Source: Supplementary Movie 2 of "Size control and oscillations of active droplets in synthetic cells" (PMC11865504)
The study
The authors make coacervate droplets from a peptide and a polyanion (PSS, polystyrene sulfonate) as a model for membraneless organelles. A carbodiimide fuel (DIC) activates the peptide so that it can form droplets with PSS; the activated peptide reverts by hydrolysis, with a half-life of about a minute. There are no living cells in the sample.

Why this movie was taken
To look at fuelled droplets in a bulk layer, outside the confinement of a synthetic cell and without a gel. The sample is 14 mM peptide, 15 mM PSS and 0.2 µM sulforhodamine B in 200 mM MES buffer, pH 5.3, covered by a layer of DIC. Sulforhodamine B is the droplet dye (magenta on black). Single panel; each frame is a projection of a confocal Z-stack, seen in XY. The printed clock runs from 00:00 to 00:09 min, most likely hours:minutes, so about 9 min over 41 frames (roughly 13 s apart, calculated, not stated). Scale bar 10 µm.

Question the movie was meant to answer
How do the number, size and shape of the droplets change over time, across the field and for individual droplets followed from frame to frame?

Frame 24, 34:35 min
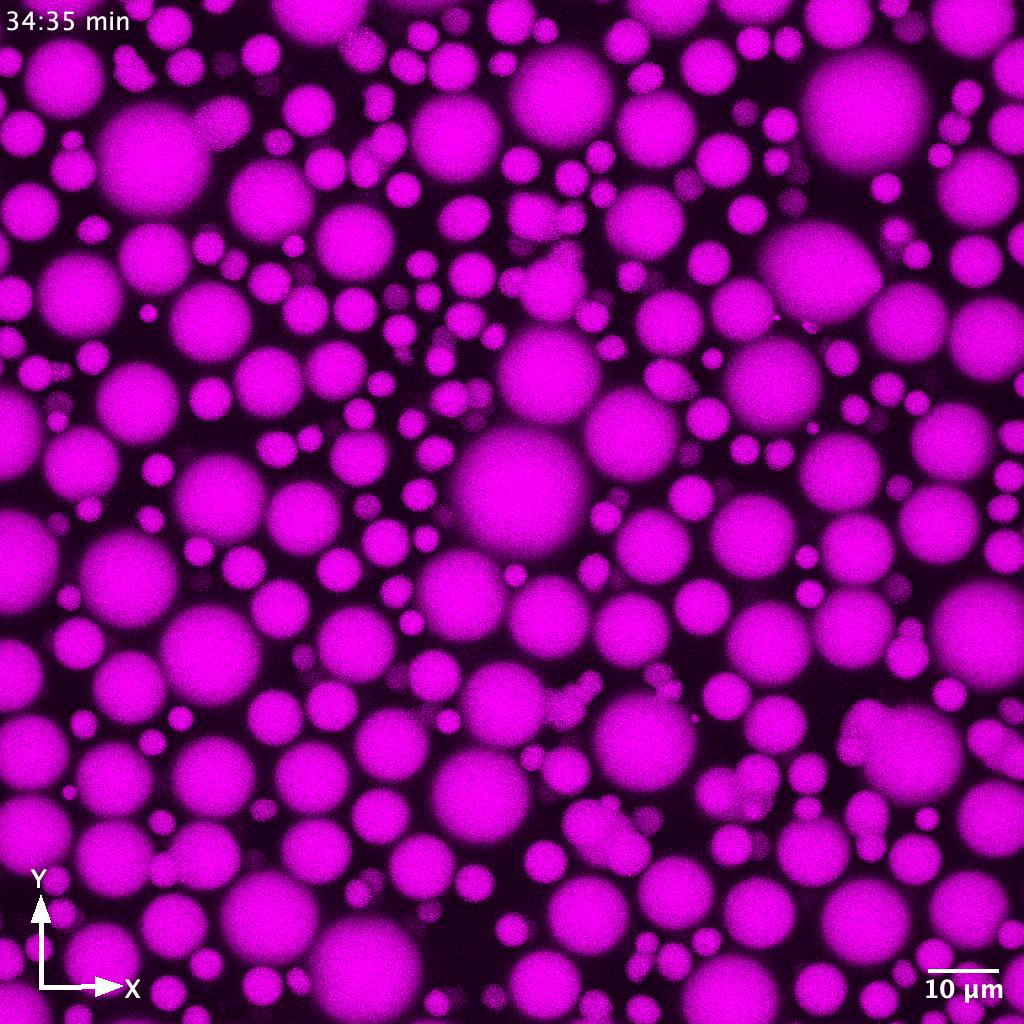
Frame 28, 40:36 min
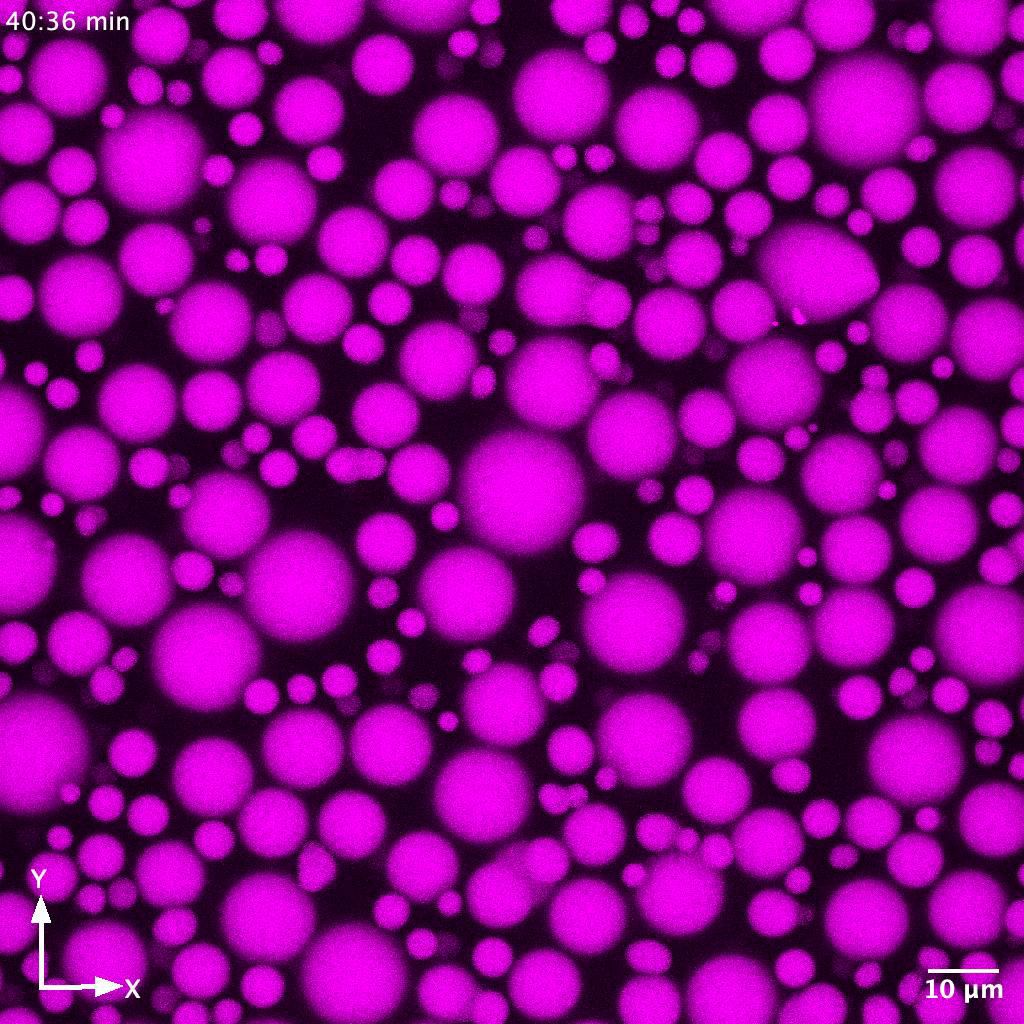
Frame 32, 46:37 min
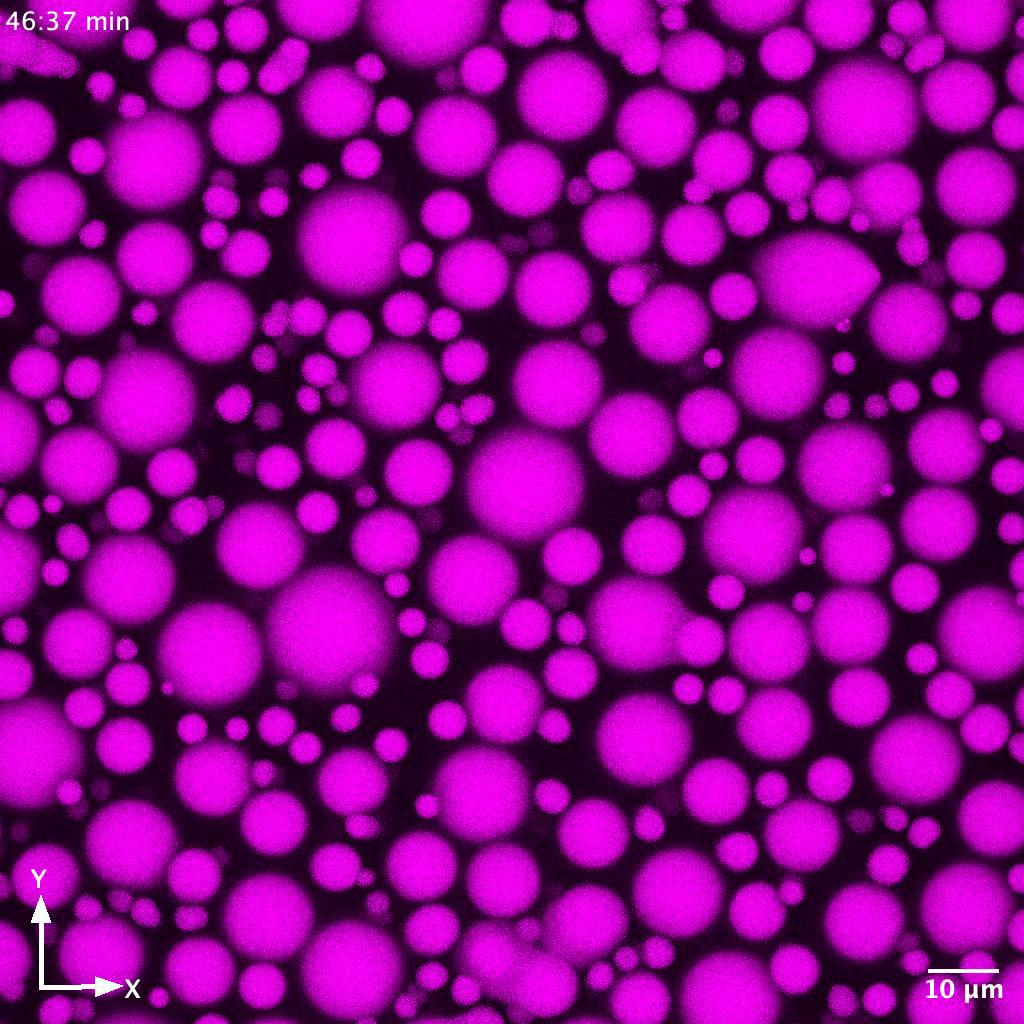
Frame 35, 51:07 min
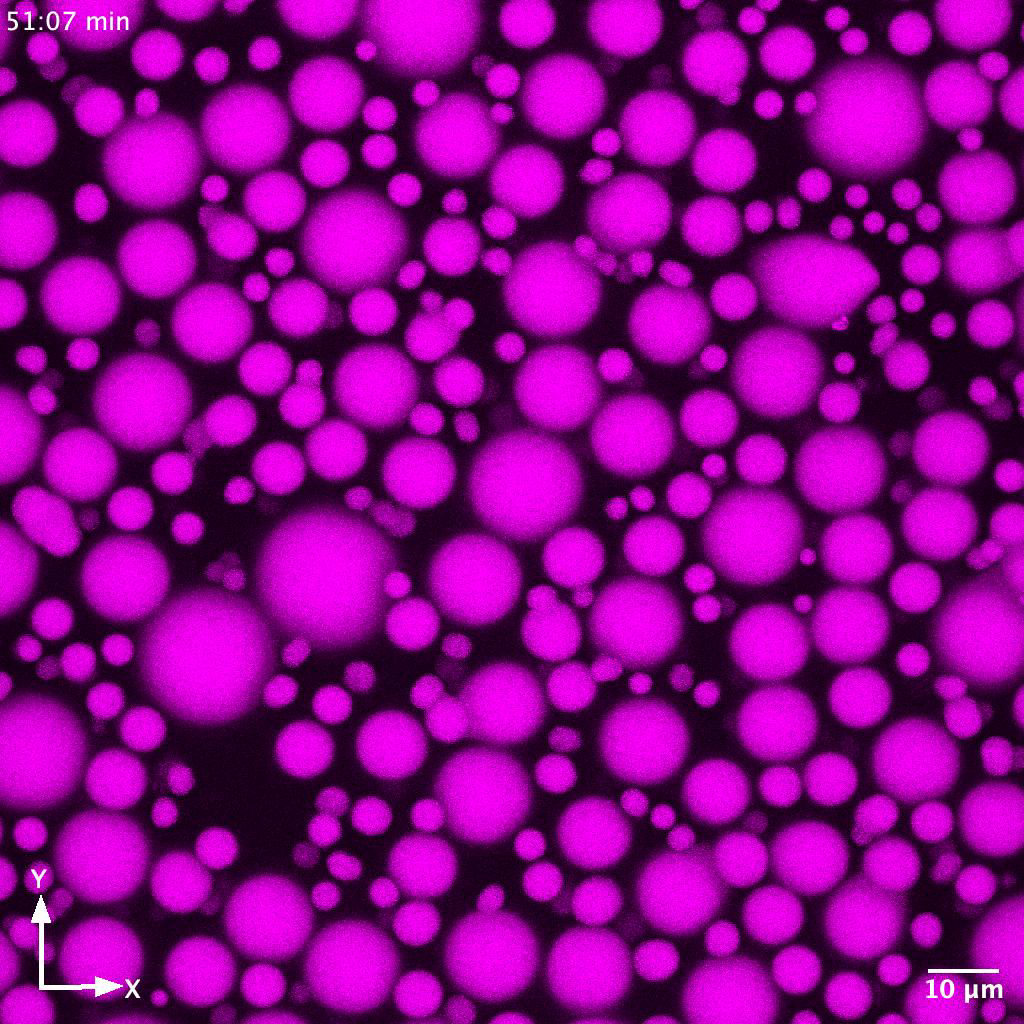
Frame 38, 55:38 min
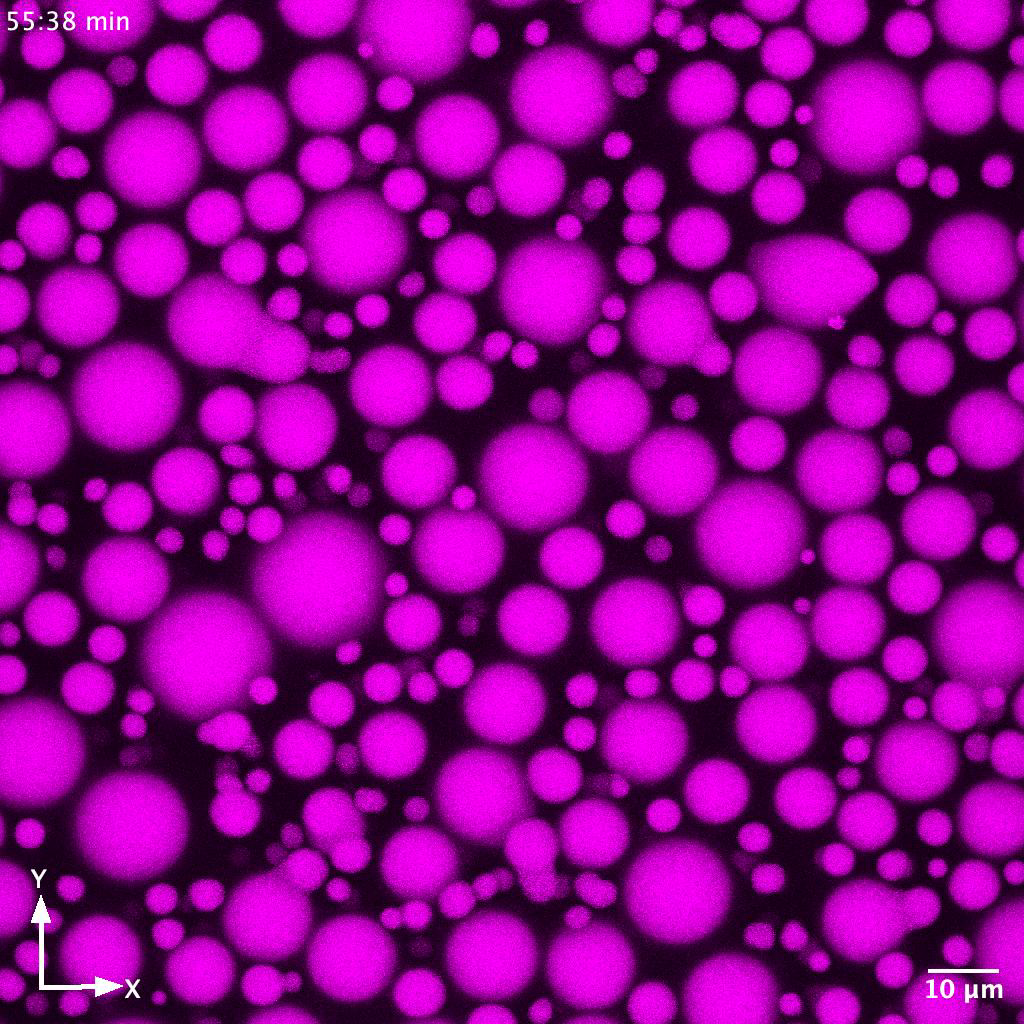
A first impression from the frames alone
Between fusions, large droplets shrink while smaller ones hold or grow, the reverse of Ostwald ripening. Seen: the central giant narrows from about 18.6 to 14 µm by the end with no visible merger. Other settled droplets above about 12 µm also narrow, those near 9-10 µm hold their width, and 6-8 µm ones tend to widen, while coverage stays near 56% (widths and coverage from the earlier notes). Established: a passive emulsion would move material the other way, and theory for chemically active droplets predicts that loss through the volume opposed by diffusive supply can select a size. Inference: hydrolysis inside outpaces supply only in large droplets, so fusion and chemistry push size in opposite directions in an open layer where fusion is never blocked. Small unseen fusions could account for some of the widening, but not for the narrowing.

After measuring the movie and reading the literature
Large fuelled droplets shrink between fusions
In a layer of chemically fuelled droplets, big droplets shrink between fusions, as the authors already report; mid-sized ones widen on balance, probably partly by swallowing small neighbours, and small ones shrink in stretches without a jump.

What could not be tested comes first. There is no passive or changed-rate version of this layer, no raw stack for volume, and no view above the stack. Hydrolysis as the cause, constant shape, and capture from above therefore remain inferences.

The large droplets do shrink between fusions: 24 of 25 tracks at 12-14 µm and 12 of 12 at 14-20 µm. The central giant goes from 18.9 µm just after fusing to 14.9 µm at frame 36. The loss shows in 19 of 20 intervals, so it is not a single focus jump.

Mid-sized droplets hold or widen on balance, as the first reader said: only 6 of 39 tracks at 5-7 µm and 8 of 47 at 7-9 µm shrink. At 3-5 µm it is an even split, 12 of 24. Steps there fall into losses and large gains, with few in between, and all 13 stretches without a jump shrink. At 2-3 µm, 16 of 17 steps are losses. Small droplets left alone thus appear to shrink too, which a single stable size near 9-10 µm does not predict.

Is the growth capture of neighbours? In four of five size classes a droplet next door vanishes significantly more often at a gain than at a loss, for example 63 of 165 against 12 of 74 at 5-7 µm; at 7-9 µm it is borderline, p=0.051. Yet most gains at 3-7 µm have no visible partner, gaining droplets had more neighbours to lose, and many small gains at 5-9 µm could be smooth growth. Capture is supported as a contributor and unproven as the main cause.

The gel movies help. With fusion blocked, 20 of 20 droplets starting at 1.8 µm or more shrink over 20 min and 6 of 7 below 1.4 µm grow (movie 4); movie 3 settles near 1.5 µm and stays flat to 60 min. A passive droplet in a synthetic cell keeps its volume (Supplementary Fig. 3). These support chemical size control, with an optimum well below the sizes in this layer.

The paper reports this finding: the movie's own caption, the text and Fig. 3B, with Figs 2E, 3I-J and 4H for mechanism and Supplementary Fig. 5 for averages. The nearest other paper opened, PMC9400878, shows fusion jumps and shrinkage in a batch that runs out of fuel.

What is left is minor: a loss rate that varies less with size than the simple scheme suggests, from selected runs. The clock reads about 60 min, not 9, against 9-11 s steps in Methods.

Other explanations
1. A true crossing from growth to loss near 9-10 µm, the first reader's view. For: track medians cross there, 5-9 µm mostly widen, many gains have no visible partner. Against: small droplets shrink in 13 of 13 quiet runs, and the gel optimum is about six times smaller. About 20%.
2. Undersupply on the crowded floor, or fuel run-down. For: loss at both ends of the size range. Against run-down: gel droplets of the same recipe are flat at 30-60 min. Undersupply is untested, can coexist with the first explanation; as sole cause about 12%.
3. Change of height, contact angle or focus. Against: repeated resets at fusion, 20 min declines, and suspended gel droplets shrink too (20 of 20). The raw stack volume, the deciding test, is not available. About 3%.
4. Ostwald ripening: would explain small losses, not large ones. Under 1%.

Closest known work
PMC11865504 (source, opened): same movie, same shrinkage, same mechanism; left over is only a size-resolved rate in the free layer. PMC9400878 (opened, passages): same laboratory; jumps are fusions, then volume-proportional loss, but with a single batch of fuel that runs out. PMC8217494 (opened, passages): active ATP coacervates without Ostwald ripening; stepwise radius jumps assigned to coalescence; no large-droplet shrinkage in those passages. PMC10582082 (opened, passages): same chemistry; very large droplets turn into shells. PMC13643503 (abstract opening only): reverse Ostwald ripening in transcriptional condensates.

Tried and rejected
My first version said droplets shrink 'whatever their size'; per-track counts do not support that on net (3-5 µm 12 of 24; 5-9 µm 14 of 86), so it is withdrawn. It also called 9 Movie 4 measurements 'tracks'; they were intervals, now replaced by distinct droplets. Half-pixel radii gave a histogram comb, replaced in a check. One script crashed. Bin modes at 5-10 µm are unstable under resampling and unused.

